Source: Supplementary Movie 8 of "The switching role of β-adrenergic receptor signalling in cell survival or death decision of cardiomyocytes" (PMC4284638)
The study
The authors combine mathematical modelling with experiments on cultured ventricular cardiomyocytes isolated from adult male Sprague-Dawley rats, and ask how the dose of the β-adrenergic agonist isoproterenol (ISO) bears on the fate of the cells.

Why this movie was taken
It is one of a set of time-lapse movies comparing ISO doses before a challenge with a death-inducing drug. Here cells on laminin were pre-incubated with 10 µM ISO for 12 h, then given ionomycin (3.5 µM in the methods). Single panel, greyscale transmitted-light-type images from an automated microscope; no fluorescent marker is mentioned. The authors score survival by counting rod-shaped cells with intact sarcomeric structure. The frame label reads "ISO 10 uM + Iono". The printed clock runs 0:00 to 9:00, apparently h:min; the caption says 5 h at 5-min intervals and the methods 10-min intervals for 5 h, so the interval is unsure. Whether 0:00 is the moment of ionomycin addition is not stated. No scale bar in the frames.

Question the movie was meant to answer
What happens to the shape and structure of the cells over time under this treatment, in how many cells, and when?

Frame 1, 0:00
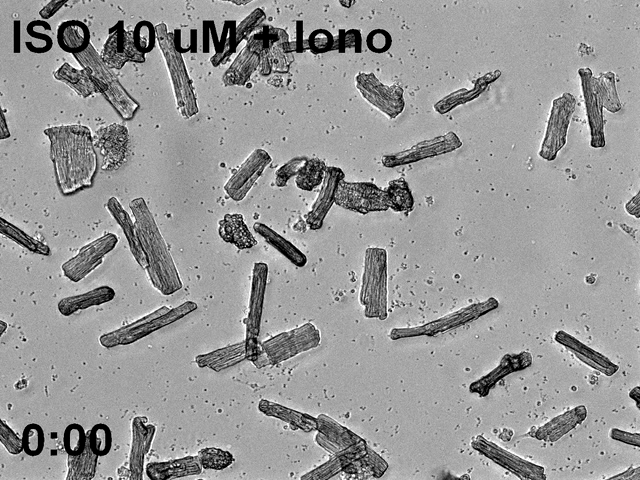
These are adult rat ventricular myocytes, lying singly or in small overlapping groups on laminin. Each is normally a brick-like rod because its parallel myofibrils, chains of sarcomeres interleaved with mitochondria, run end to end and are held by the cytoskeleton and membrane. In a healthy cell, calcium rises briefly with each beat, then is pumped back into the sarcoplasmic reticulum and out of the cell, so the sarcomeres relax. β-adrenergic stimulation raises cAMP and PKA activity and enlarges that calcium cycle; it also feeds both survival and death signalling, with the balance thought to depend on dose and duration. Ionomycin carries calcium across membranes. If pumps and mitochondria cannot cope, sustained calcium and failing ATP should lock the myofibrils into hypercontracture, turning a rod into a short, blebbed mass. The test is how well cells withstand this after 12 h of high ISO.

At 0:00 most cells still hold the rod form, with straight sides, blunt or stepped ends and lengthwise myofibrillar texture, so their contractile scaffold is largely intact. A minority have already collapsed into granular, blebbed bodies, and a few are bent or knobbed. Isolation damage, ISO or early ionomycin action could explain these; this frame cannot separate them.

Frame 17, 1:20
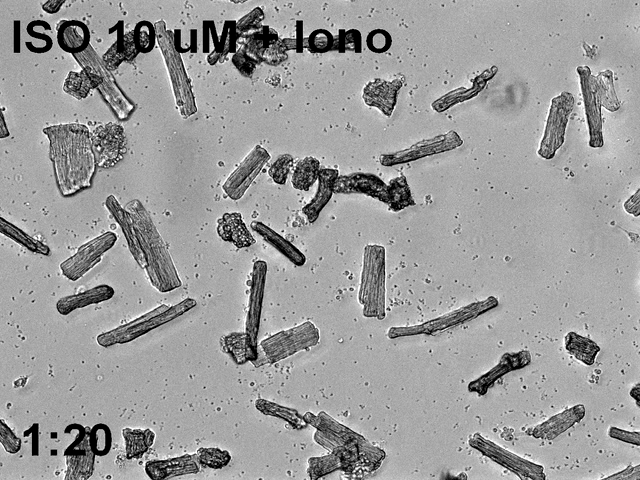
Individual myocytes are now failing one by one, probably as each loses control of calcium or runs short of ATP and its myofibrils lock short. At least five cells shorten into compact blocks. One, beneath the crossed rods, has done so by 0:20. Several others hold their form to about 1:00 and are collapsed by 1:20, including the isolated rod at lower right, now roughly half its length. They shorten along the myofibril axis while staying broad, which points to sarcomere contracture rather than simple detachment or shrinkage.

Most of the new blocks are still squarish, with little blebbing so far. In other myocyte studies, square shortening accompanies ATP-depletion rigor and calcium-driven hypercontracture is more often rounded and blebbed, but shape alone cannot decide here. In the central chain, an already granular cell narrows around 0:30 and later buckles.

Most rods remain straight and textured, so tolerance varies widely between cells; without a comparison dose, ISO's contribution is unknown.

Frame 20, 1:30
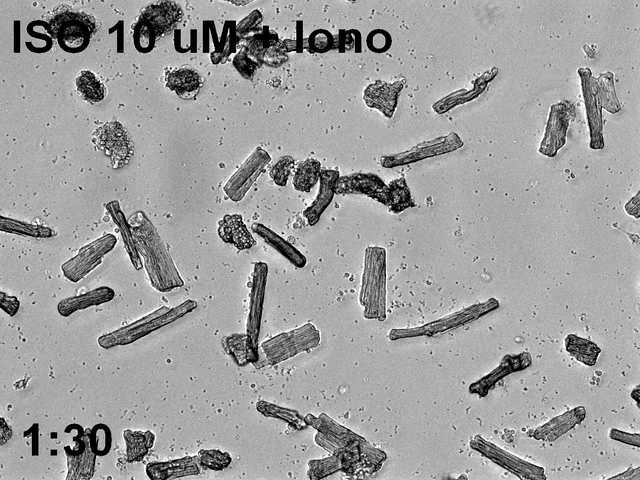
Loss now comes in a local burst: within one step, the whole upper-left group apart from one granular body leaves its place. It includes two long rods and the broad, sheet-like cell, but also the short block and the dark granular cell that had already collapsed. Four compact, dark, blebbed bodies appear in that area. One, with a large clear membrane bleb, lies where the isolated rod was, so that rod probably hypercontracted in place, with membrane lifting off its shortened myofibrils. The other bodies cannot be matched to particular cells; the sheet may have collapsed or simply let go of the laminin.

Nearby, the left-edge rod swings, and a narrow myocyte shortens slightly and parts from its broader partner, so something also disturbed this group mechanically. Fine debris on the dish there keeps its pattern, which argues against a strong sweep of fluid; the pull of contracting, touching cells on weak adhesions could be enough.

Near the right edge, one rod loses about a seventh of its length in the same step, its upper end frayed and its middle briefly out of focus, so contracture can be partial. Most rods elsewhere are unchanged.

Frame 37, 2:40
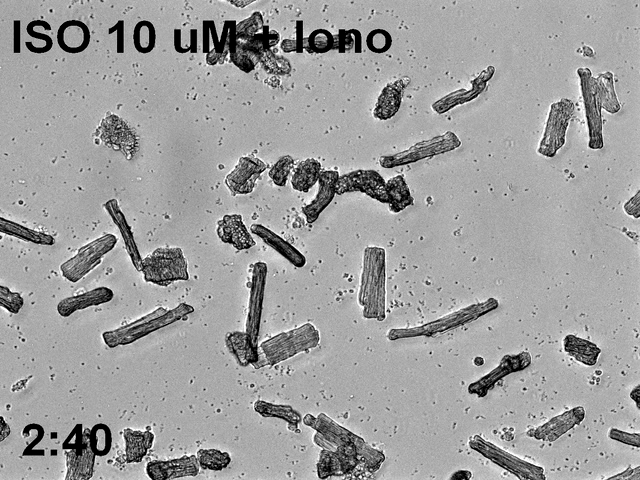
Contracture is now taking single myocytes in stages, and at least four more change or give way. The broad cell in the left pair already has a rounded clear bulge at its upper end at 1:30. That end draws down toward the lower one, which stays in place, presumably held by laminin; more than a third of its length is gone by 2:10, about half by 2:30, and it is a folded block by 2:40. Its narrow partner keeps its rod form. The rod beside the central chain loses about a fifth of its length at 1:50 with flared ends, holds, then shortens again with small blebs by 2:20. A cell in the lower crossed group also compacts between 2:10 and 2:30. The upper-middle block, square since 1:10, turns within one step at 2:10 into a narrow, granular, blebbed body. These pauses suggest partial calcium or ATP control before final failure, though neither is measured.

The right-edge rod comes back into focus about a seventh shorter than before and then holds that length, so a partial contracture need not doom the cell.

The dark blebbed bodies at upper left are gone by 2:10, the one at the isolated rod's place after staying put, increasingly defocused, for half an hour; contracted cells there evidently lost their hold. Most rods remain intact.

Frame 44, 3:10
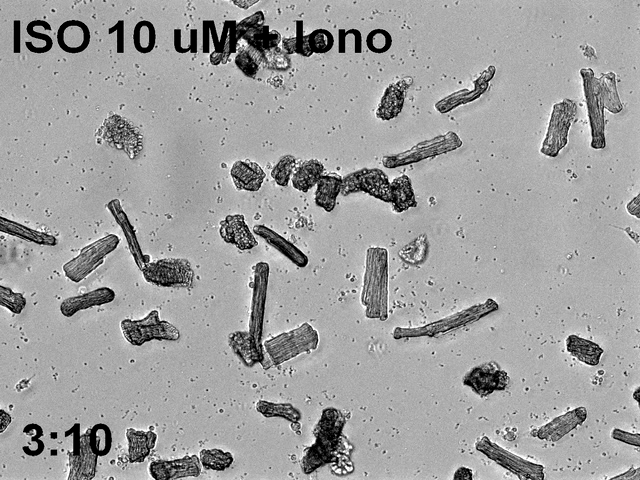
Contracture claims at least five more myocytes, and some pass through a halfway state in which part of the myofibril array is locked short while the rest still holds length. The knobbed cell at lower right loses its remaining shaft by 2:50 and is a dark, blebbed clump by 3:10, so a segmental contracture can precede whole-cell failure, though the right-edge rod still holds its partial one. In the lower crossed group the long rods shorten together by 2:50 and by 3:00 form one dense mass; the clear bubbly body beside it is not a new bleb, since it lay under these cells from the start and is now uncovered. A left-hand rod loses about a fifth of its length in each of two steps, 3:00 and 3:10, with flared ends. The bent limb of the central chain becomes a block by 3:00, and a rod in the upper group collapses in the same step.

Two earlier blocks, at the chain's left and beside the narrow left cell, now round or narrow and gain blebby edges. Square and blebbed forms may therefore be stages of one process, which weakens my contrast between ATP-depletion rigor and calcium overload. Many other rods remain straight and textured.

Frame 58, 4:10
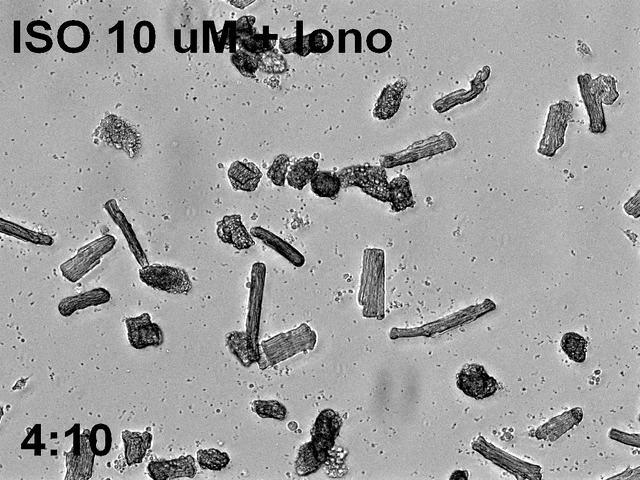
Most of the change this hour is remodelling in myocytes that had already shortened; few intact rods newly fail. The square block in the central chain and the block near the right edge both become compact, rounded bodies by 3:30. The lower dense mass resolves into two smoother lobes by 4:10. This supports square and rounded forms being stages of one process: the locked myofibrils probably lose their Z-disc and cytoskeletal order, so they no longer hold a brick outline. Proteolysis by calcium-activated calpains could contribute, but nothing here reports it.

Partial contractures also complete: one left-hand myocyte draws in its pale projecting end by 3:30, and the small knobbed cell at lower centre becomes a short block.

New contracture does occur. At upper right, the thin sheet-like cell crumples by about 3:20, and the adjoining rod loses about a quarter of its length over 3:20 and 3:30 yet stays elongated. Contact might have mattered, but coincidence is equally possible. A rod in the upper group collapses in one step at 3:40, and the lower-left rod starts to shorten and flare.

About fifteen other rods keep their length and texture, suggesting a more tolerant subpopulation.

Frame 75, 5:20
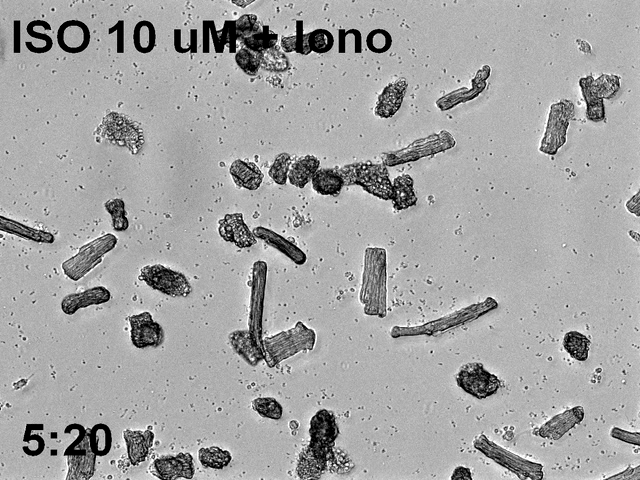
Contracture is now sporadic, but cells that held out for hours can still fail abruptly, so long survival is not protection. The narrow left-hand rod, still full length at 4:10, crumples to a kinked form about half as long by 4:20 and a small dumbbell by 4:30. Its lower end pulls away from the blebbed neighbour while its upper end stays put, probably held by laminin. This rapid, near-total shortening fits sudden loss of calcium or ATP control; the slow step was probably whatever exhausted its reserves.

At upper right, the partly shortened rod holds until 4:30, loses nearly a fifth of its length in one step at 4:40, pauses to 5:00, then shortens a little more at 5:10 as a dense, broad segment forms at its lower end: another staged contracture. The lower-left rod fails gradually instead, becoming a stubby block by 5:20.

Older casualties keep remodelling: the small lower-central block rounds up by 4:40, and the lower dense mass, which had looked smoother, becomes granular and blebbed in its lower lobe. Most remaining rods keep their texture and nearly all their length.

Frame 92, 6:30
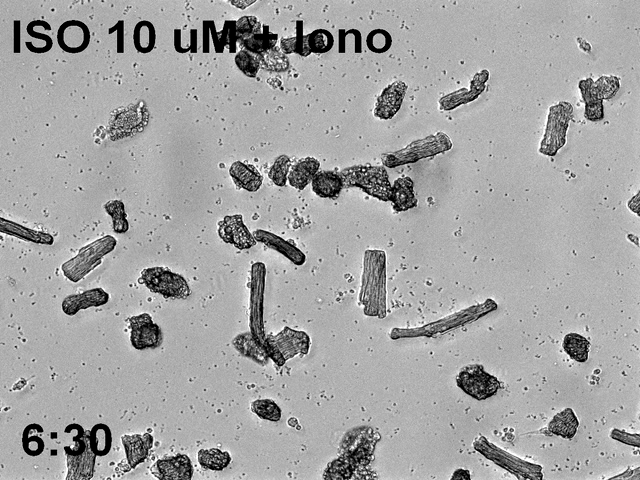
Contracture remains sporadic, but it shows both speeds. The short rod at lower right, still elongated and textured at 5:20, loses a third or more of its length across one or two steps. At 5:30 it is already an angular block, and the thin tail that had always trailed from its outer end is now drawn out into longer strands, probably membrane or adhesion still fixed to laminin. The broad striated cell beside the upright central rod instead loses length slowly from about 5:40 to 6:30, and its margin crumples while striations persist. That suggests partial loss of relaxation, against whatever ATP and calcium control remain.

The upright rod touching it stays long, but its foot is carried toward the shortening cell, so its lower third bends. The two cells are probably stuck together: force passes between them, while contracture itself does not.

Among older casualties, the lower dense mass raises a clear membrane bleb by 5:30, then by 6:00 tips over and becomes paler and granular. It may have come loose or lost its membrane barrier; permeability is not measured. The lower-left block rounds up. The granular cell at upper left turns around 6:20, probably passively.

Most other rods are little changed.

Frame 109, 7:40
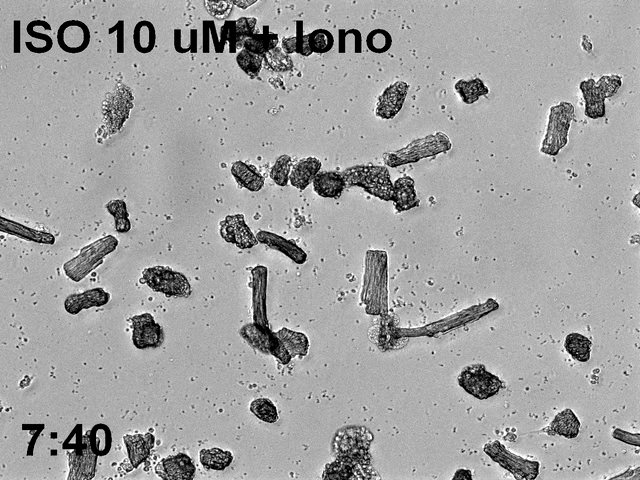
Staged contracture continues in only a few myocytes. The bent cell at upper right has been creeping shorter and is about a quarter below its starting length at 7:00; it then loses another fifth in one step at 7:10 and is a dark, knobby block by 7:30. Slow decline followed by rapid collapse suggests reserves draining to a threshold. Its early bend may have marked a segment already locked short. The lower-right rod keeps its length to 7:10, then loses roughly a fifth at 7:20 but stays elongated, so its contracture is still partial. The short dark left-hand rod also creeps, now about a fifth shorter than at the start and developing a waist.

In the central pair, the broad cell becomes more compact, and the upright rod stays clearly bent in its lower third, with its foot beside that cell. The pale cell beneath them also shifts, so passive movement could explain part of this.

A bubbly, pale body appears in one step between the broad upright rod and the slender rod. Both keep their shape, so it is probably a loose dead cell settling there, although blebbing from a hidden rod end cannot be excluded. The granular upper-left cell also swings freely, consistent with weak adhesion. About a dozen rods still hold their form and texture.

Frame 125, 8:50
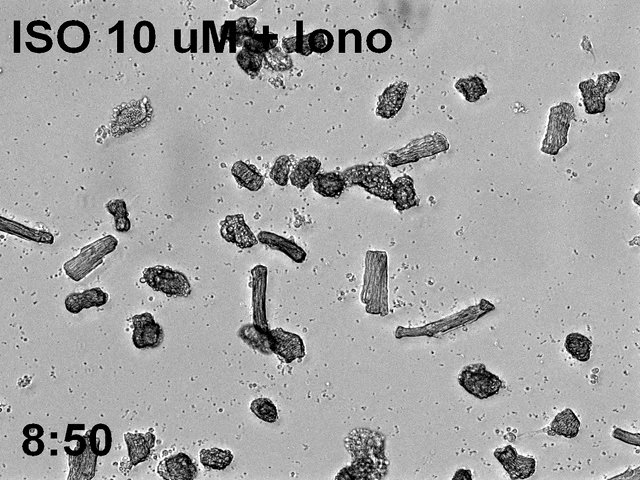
Contracture has slowed to two late completions. At upper right, the rod that had been shortening in stages since 3:20 becomes a compact dark body within one step at 7:50, and the crumpled sheet cell attached to it curls up at the same moment, so the two probably pull on each other. The lower-right rod, which had already lost about a fifth of its length, draws in to a pinched, knobby block by 8:00, more than a third below its starting length, and then holds. In both, a gradual decline ended in a rapid final step, probably when remaining calcium or ATP control failed.

In the central pair, the broad cell becomes darker, rounder and less visibly striated by about 8:00 and now covers the foot of its upright neighbour. That rod keeps its exposed shaft straight and striated, but its bent lower end is hidden, so its full length can no longer be judged. The bubbly body between the broad upright and slender rods is gone by 7:50, leaving both rod ends whole; this favours a loose dead cell over a bleb. The slender rod's outer end folds into a flared cap at 7:50 and stays so, a partial contracture of that end.

The upper-left granular cell turns again and looks paler inside a bubbly rim, perhaps from membrane damage. About ten cells remain rod-shaped, some partly shortened, so a tolerant minority persists almost to the end.

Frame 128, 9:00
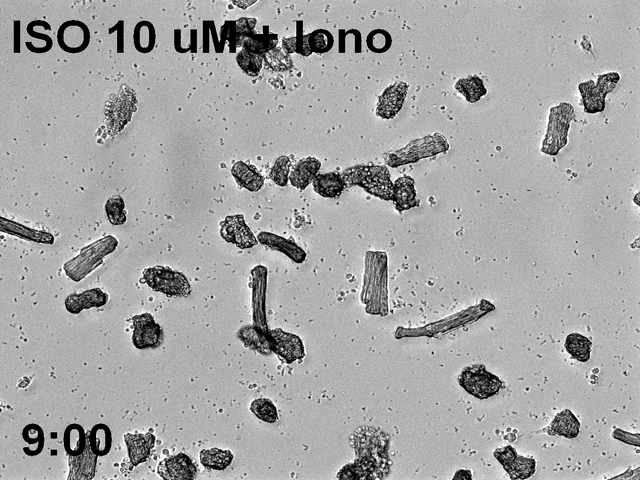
No intact rod newly fails in this last step; the change is late remodelling of myocytes already lost. The left-hand dumbbell, formed by abrupt contracture at 4:30, loses its narrow waist and becomes a compact oval. Its two contracted ends have probably merged as residual cytoskeletal or adhesive restraint gave way, though folding or tipping could look similar. The granular upper-left cell swings upright and keeps its blebbed rim, most likely turning passively on weak adhesion.

About ten myocytes, some at the frame edges, remain rod-shaped, and the clearer ones keep their lengthwise texture. Few are unaltered: the short dark left-hand rod ends about a quarter shorter than it began and several others about a tenth shorter, while the broad left-hand rod keeps its length. Tolerance is thus graded, and slow shortening may be the sign of a cell running down its calcium or energy reserve. Most other cells are contracted blocks or blebbed bodies. Losses were concentrated by about 3:10, then became sporadic. Rod shape does not prove viability, and this movie alone cannot show whether 10 µM ISO protected or sensitised the cells.

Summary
Adult ventricular myocytes keep their rod shape while calcium pumps and ATP let parallel sarcomeres relax. Ionomycin floods cells with calcium; when control fails, the myofibrils should lock short in contracture. Neither calcium nor ATP is measured here.

At 0:00 most cells are textured rods and a minority are already blebbed. Individual rods then fail asynchronously: at least five shorten by 1:20, and more do so between 1:30 and 3:10, often in steps. At 1:30 five upper-left cells, two of them already contracted, leave their places together; dark blebbed bodies appear there and are gone by 2:10, so contracture and detachment are mixed. From 3:10 to 4:10 many shortened blocks round up, probably as Z-disc and cytoskeletal order is lost. New failures are then sporadic: the narrow left-hand rod at 4:20–4:30, the lower-left rod by 5:20, the short lower-right rod at 5:30, the bent upper-right cell by 7:30, the staged upper-right rod at 7:50 and the last lower-right rod at 8:00. At 9:00 about ten myocytes remain rod-shaped, several of them a tenth to a quarter shorter than at the start.

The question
Largely answered for shape, only partly for ISO's effect. Roughly forty myocytes are rod-like or elongated at 0:00, about fifteen to twenty at 4:10 and about ten at 9:00; overlaps, edge cells and detached cells make these counts approximate. Failing cells shorten along the myofibril axis into blocks, then usually become rounded, granular or blebbed. Losses concentrate before about 3:10. The frames at 0:00, 2:40, 4:10 and 9:00 show this best.

In the companion movies with the same clock, counted by eye, nearly half of the cells are still rods at 9:00 with ionomycin alone and well over half with 10 nM ISO, against about a quarter here. So this field gives no sign that 10 µM protects. It is one field per condition, and some cells here were lost by detachment, so it cannot prove sensitisation.

The true timescale is uncertain: there are 55 images on 10-min clock steps; at the caption's 5-min interval they would span 4.5 h, near its 5 h. The study's control movie has the same mismatch.

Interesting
First, contracture can stop partway. The rod near the right edge loses about a seventh of its length around 1:30, then keeps that length and its lengthwise texture to 9:00. Calcium may be contained by mitochondria and pumps, or the membrane may have resealed. The observation is sure, the cause a guess; image calcium along single cells with a membrane-impermeant dye.

Second, touching myocytes fail at different times but still pull on each other. The upright central rod stays rod-shaped though both neighbours collapse, but the shortening one bends its lower third; the narrow left-hand rod outlasts its partner by nearly two hours. In other work contracture spreads between paired cardiomyocytes through gap junctions (PMC12325465), so junctions here may be absent or closed, or reserves may differ. Moderately sure, from few pairs; test with dye transfer and single-cell calcium and ATP sensors.

Third, square blocks later round up, as in the central chain between 3:00 and 3:30. This could reflect calpain digestion of the cytoskeleton, or simply loss of adhesion. The sequence is fairly sure, the mechanism not; test calpain inhibitors and label Z-discs.

